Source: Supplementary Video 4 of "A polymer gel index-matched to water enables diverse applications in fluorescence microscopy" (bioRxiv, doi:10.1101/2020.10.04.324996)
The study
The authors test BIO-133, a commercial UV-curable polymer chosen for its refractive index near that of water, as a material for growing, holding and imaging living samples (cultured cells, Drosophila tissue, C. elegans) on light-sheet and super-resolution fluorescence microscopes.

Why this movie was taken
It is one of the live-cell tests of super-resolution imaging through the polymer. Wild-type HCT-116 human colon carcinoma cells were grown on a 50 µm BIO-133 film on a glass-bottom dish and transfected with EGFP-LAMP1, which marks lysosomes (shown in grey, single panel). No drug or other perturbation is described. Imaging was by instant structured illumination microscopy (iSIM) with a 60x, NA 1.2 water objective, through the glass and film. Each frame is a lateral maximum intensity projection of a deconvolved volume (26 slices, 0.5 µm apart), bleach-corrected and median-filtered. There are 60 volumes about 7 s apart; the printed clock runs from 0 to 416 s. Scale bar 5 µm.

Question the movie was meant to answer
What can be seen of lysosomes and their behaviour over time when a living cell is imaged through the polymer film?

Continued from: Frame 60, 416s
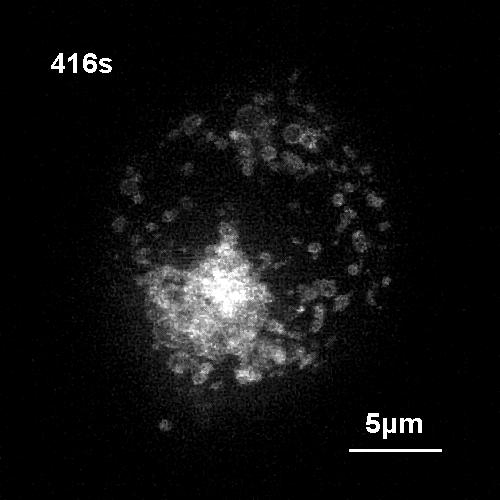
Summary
EGFP-LAMP1 marks the limiting membranes of lysosomes and late endosomes in this unperturbed HCT-116 cell. A dense mass, probably pericentrosomal and perhaps including Golgi, keeps its position to within about 1 µm from 0 to 416 s, while individual organelles move between it and the cell edge. In other cells, most endosomes sit in a relatively immobile perinuclear cloud and only some escape to fast dynein and kinesin transport (PMC4930482). Here the mass is fixed as a whole, but its fine texture changes about as fast as the periphery, so its members are probably not frozen. Motors and microtubules are not labelled. In the clearest run, an oval lysosome rests until 262 s, covers nearly 4 µm by 304 s, then stops; its path goes past the mass more than away from it. A ring-shaped lysosome leaves the mass's apex and returns at 353–367 s. Most files form and break up within seconds (182–203 s, 213–227 s), so they were probably aligned vesicles. Close contacts often separate, and no fusion or fission is proven. A swollen compartment nearly 2 µm wide recurs to the end, dim by 416 s. The far side holds 11–13% of the signal throughout, but the tip below the mass empties: its LAMP1-positive area falls from 6.4 µm² at 0 s to 3.1 at 203 s and about 2 by 311 s.

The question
The movie answers it partly. Through the film, lysosomes appear as separate rings with dimmer lumens, so the limiting membrane can be told from the interior in larger organelles (0, 98, 416 s). A nested ring is visible at 98 s and paired rings at 276, 311 and 416 s. Over time, runs, pauses, docking and regrouping are clear (262–311 s, 381–409 s). Fusion, fission and tubulation remain unsettled, because 7 s sampling and depth projection allow swaps and overlaps, and the mass is too crowded to follow. Without a film-free control, the movie cannot show whether BIO-133 alters resolution or behaviour.

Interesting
First, the tip loses its lysosomes gradually from the start, while some crowd the mass's lower border (213–234 s). This could be inward transport or thinning or retraction of the tip. I am sure of the loss, unsure of the cause. A plasma-membrane marker, with and without dynein inhibition, would separate them.

Second, thin strands or rods leave the mass's side along nearly the same line at 189–220, 248 and 374–416 s, and a stalk hangs from the swollen compartment through most of the movie. Reuse of one microtubule is the likeliest reading; recurrent membrane tubules are possible. A microtubule label and sub-second imaging would test this.

Third, lysosomes often touch without lasting merger. A group parked beside the mass is two bodies at 269–276 s, appears to gain a member at 346 s, and drops to half its signal when single at 388 and 409 s, which argues for departure. Another pair below the mass keeps its combined signal on becoming one body at 112 s, so it is the best fusion candidate, though it dims when a neighbour appears at 126 s. In HeLa cells, tethered late endocytic organelles can exchange content through small pores and then part (PMC8186482), which this membrane label cannot report. Confidence is moderate; faster two-colour imaging of content mixing, with HOPS depletion, would test it.

